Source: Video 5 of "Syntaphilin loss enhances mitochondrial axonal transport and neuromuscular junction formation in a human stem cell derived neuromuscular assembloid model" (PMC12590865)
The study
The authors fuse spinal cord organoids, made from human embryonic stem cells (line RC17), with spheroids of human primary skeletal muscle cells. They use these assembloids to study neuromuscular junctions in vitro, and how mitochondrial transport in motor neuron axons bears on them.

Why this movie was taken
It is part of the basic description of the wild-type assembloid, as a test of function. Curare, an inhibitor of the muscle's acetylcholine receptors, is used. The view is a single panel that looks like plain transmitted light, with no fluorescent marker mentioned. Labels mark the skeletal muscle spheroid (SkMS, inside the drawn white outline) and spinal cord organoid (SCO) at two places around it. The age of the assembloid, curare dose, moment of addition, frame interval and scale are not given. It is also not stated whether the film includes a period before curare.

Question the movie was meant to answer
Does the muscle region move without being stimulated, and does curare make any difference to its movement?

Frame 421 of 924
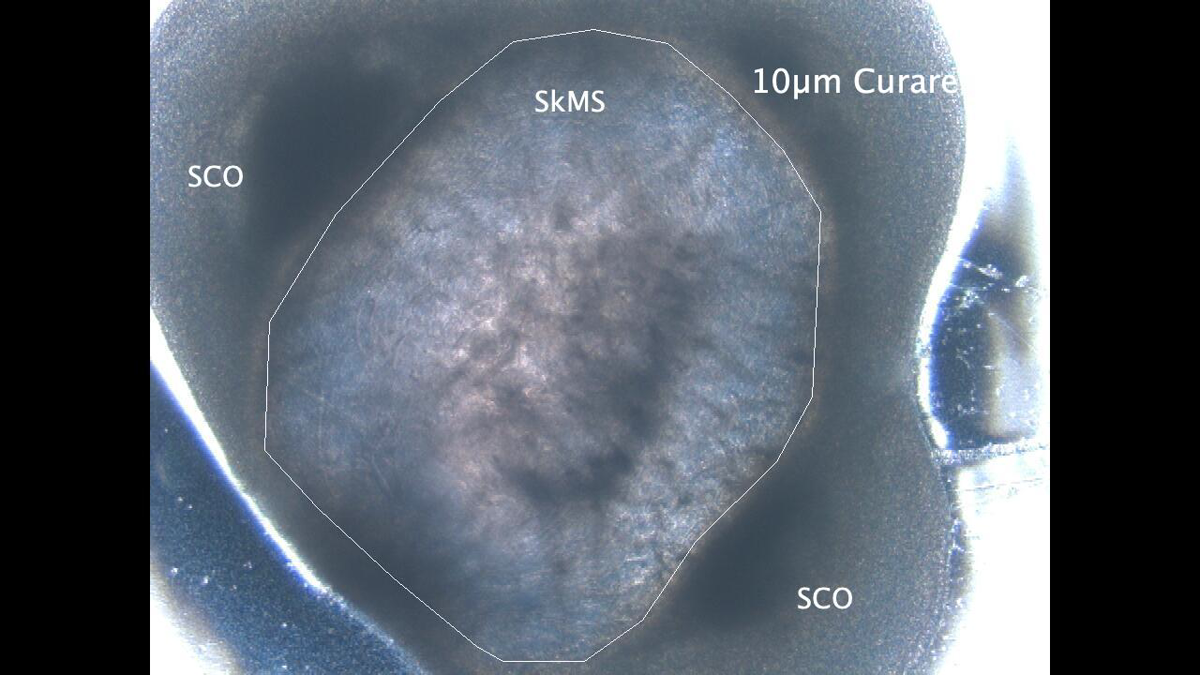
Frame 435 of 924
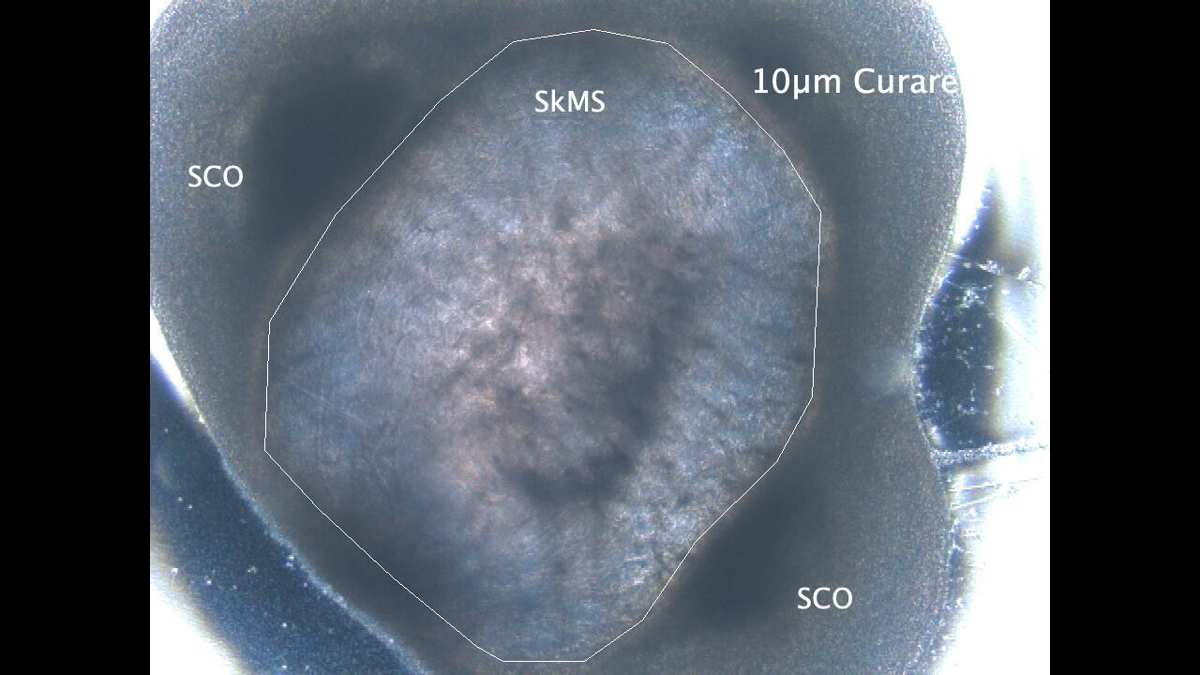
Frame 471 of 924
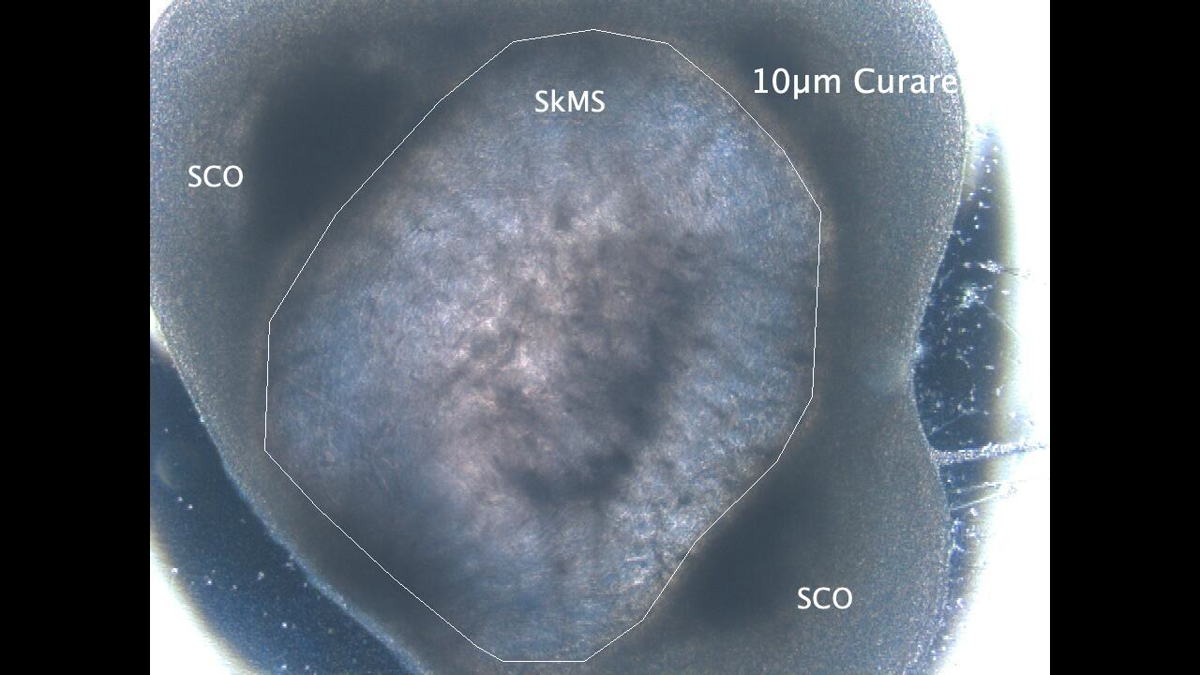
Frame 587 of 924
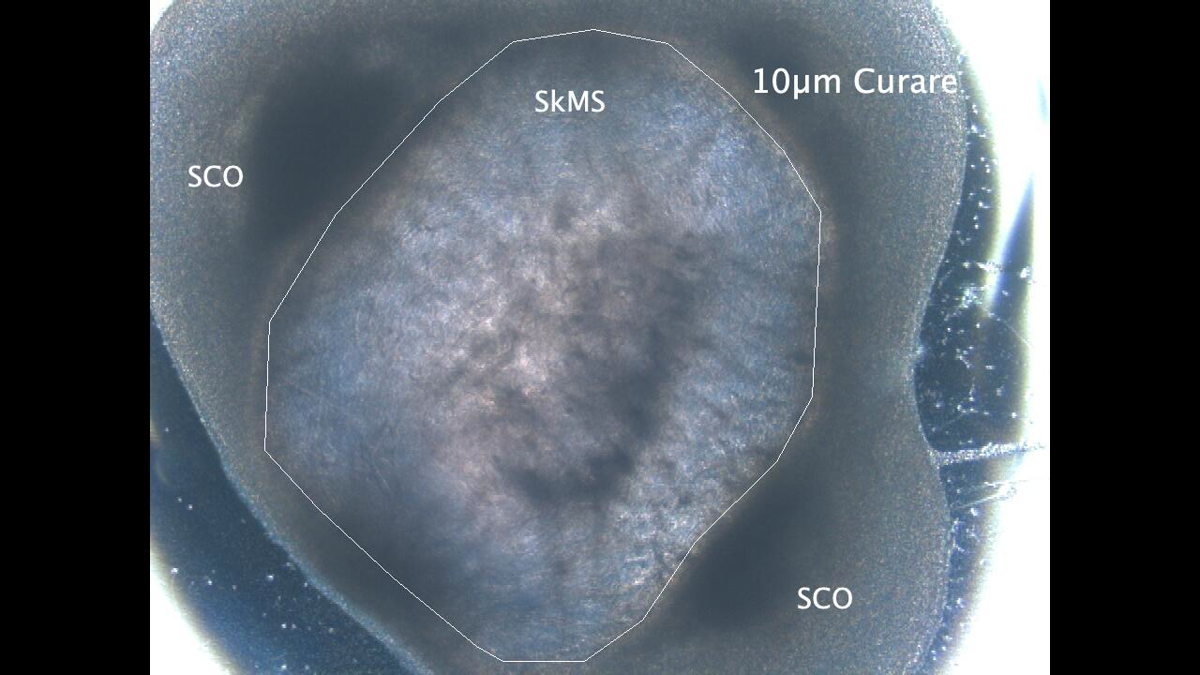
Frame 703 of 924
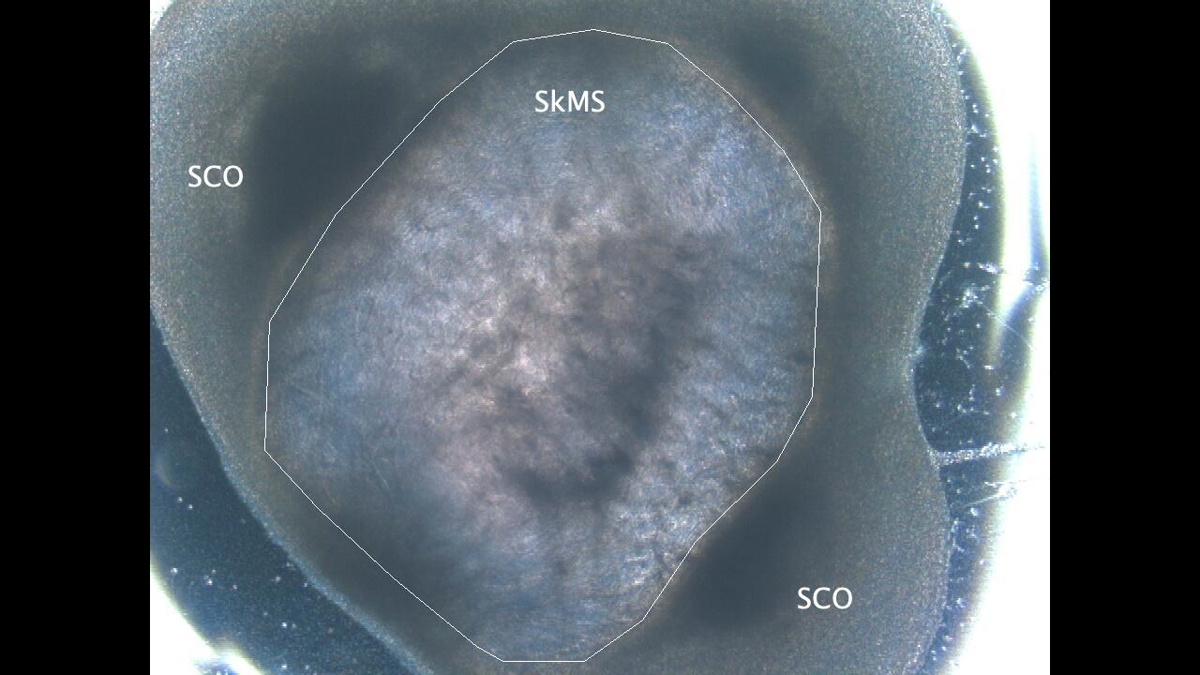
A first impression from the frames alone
Curare divides the twitching muscle into a silenced population and a spared one. Seen: before the drug, core-side tissue and border streaks twitch at similar rates (about 5, 8 and 8 against 6, 7 and 10 events in three equal stretches). After frame 505 the core-side tissue has no comparable twitch. The border streaks still jerk about 5, 7 and 5 times in the last three stretches, at similar size, and the opposite patch also continues. Established: curare competes with acetylcholine at muscle nicotinic receptors, and other human nerve-muscle co-cultures vary in how much contraction survives it. Inference: one spheroid may hold both nerve-driven and self-excitable myotubes, or synapses with very different safety margins. Border myotubes lie nearest the spinal cord tissue, so they would be expected to be innervated. Their resistance is therefore the more surprising half.

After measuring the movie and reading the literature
Curare quiets lab-grown muscle without fully stopping it
In one film of a human nerve-muscle assembloid, curare reduced movement in all 40 muscle patches that had been clearly active, most strongly in the centre, but several spots near the edge kept twitching until the end, although the paper says contraction stopped.

The cause of what follows is untested: the film is one specimen, with no vehicle addition, second dose, washout, calcium or staining. What can be tested is whether movement stops, as the paper states, and whether it stops evenly.

It does not stop. Inside the outline, all 40 patches that were clearly active before the drug move less afterwards, but only 5 of 40 are essentially silent in every later stretch. The fall comes at about frame 495-505, some 90-100 frames after addition, with no cut in the film. Four foci near the border keep twitching to the end. The clearest, on the right flank, jerks until about frame 630, rests for over 100 frames and resumes; its typical jerk keeps its size but its count roughly halves. The foci are nearly uncorrelated with one another.

The fall is uneven for strong movements. At the middle threshold 20 of 24 central but 4 of 16 border patches lose over three quarters of their activity; at the high threshold it is 12 of 12 against 5 of 11. At a low threshold, however, the difference disappears (0.37 against 0.42), and no patch is silent. Central activity also creeps back late in the film. So 'a silenced population and a spared one' is too strong; 'a graded loss, deepest in the centre, with persistent border foci' fits. The first reader's own example also needs correcting: core-side tissue beside the right focus simply moves with it (r about 0.9) before and after.

Fewer twitches with largely kept size at one focus would suit incomplete competitive block, with strong junctions sometimes still reaching threshold. This is inference, and size does fall at the left site. A general weakening that removes the summed pull on the core explains much of the pattern too. Self-excitable myotubes remain possible: the muscle-only spheroid in Video 6 is still, but that is one field of 100 frames, and muscle-only 3D human tissue twitches elsewhere.

Incomplete block at a similar dose is in print: irregular spasms returned under 8 µM tubocurarine, while 12.5, 25 and 100 µM were reported as abolishing contraction. What is left as new is modest: within one assembloid, residual movement is uneven, so scoring block at one chosen site could mislead, and this film does not show that contraction stopped. Raising the curare dose, then adding bungarotoxin, then tetrodotoxin, with calcium imaging in core and border and a vehicle control, would separate the explanations.

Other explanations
1. Graded loss of summed pull (about 20%): all muscle is weakened alike and the core, moved by many neighbours, drops below threshold. For: all patches decline; no patch is silent and no depth effect is seen at 1.15x; upper-core motion tracks the upper-left focus (r 0.60 and 0.61); depth rings change only 0.68 to 0.52. Against: at 1.4x, 12 of 12 central vs 5 of 11 border patches fall below a quarter; noise-corrected amplitude ratios at two central points (upper bounds 0.33 and 0.40) lie below those of A.
2. Self-excitable border myotubes (about 15%). For: discrete, independent twitches under curare; muscle-only 3D human tissue can twitch (PMC6516829). Against: Video 6 is still (short, one field); border rates also fall.
3. Slow or uneven drug access, or recovery with time (about 10%). For: frame rate and exposure are unknown; activity creeps up in later thirds in both zones. Against: the buried core is the quieter part, and core and border quieten together at about 497-520.
4. Focus, refraction, settling or compression (about 5%). For: brightness and meniscus shift, core fine texture falls 10%, codec blocks are visible. Against: no cut, stable outside noise, A's twitches are visible in a raw kymograph.
5. Mechanical disturbance by pipetting: not excluded, since there is no vehicle film.

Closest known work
Nearest: PMC7599749 (opened): rat spinal cord with human myotubes; 8 µM tubocurarine halts contraction, with low-frequency irregular spasms back by 30 min. Same: residual irregular activity at a similar dose. Differs: monolayer; a recovery in time; no spatial comparison in the passages read. What is left as new: uneven residual movement mapped within one assembloid, n=1.
PMC8346474 (opened): 12.5 µM tubocurarine abolished contractions at single chosen sites.
PMC6516829 (opened): 25 µM abolished glutamate-evoked contraction; muscle-only 3D tissue twitches.
PMC8175425 (opened): 100 µM ablated twitches.
Eight searches returned no title or opening describing spared and silenced regions in one assembloid.

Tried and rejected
A sharp silenced/spared split: rejected, since at the low threshold 0 of 58 patches are silent and depth has no effect. Core-side strip beside A as a separate population: rejected, mechanically coupled. Splice at frame 497: rejected. Compression as sole cause of pre-drug core motion: judged unlikely, block grids are visible but weaker than the contrast. First coarse tile tracking was dominated by flat areas and drawn lines. Fine territorial maps are not trusted: ratio maps agree only weakly between thirds (r 0.28-0.37). The running-index rise at about 490-515 is an edge or settling effect.

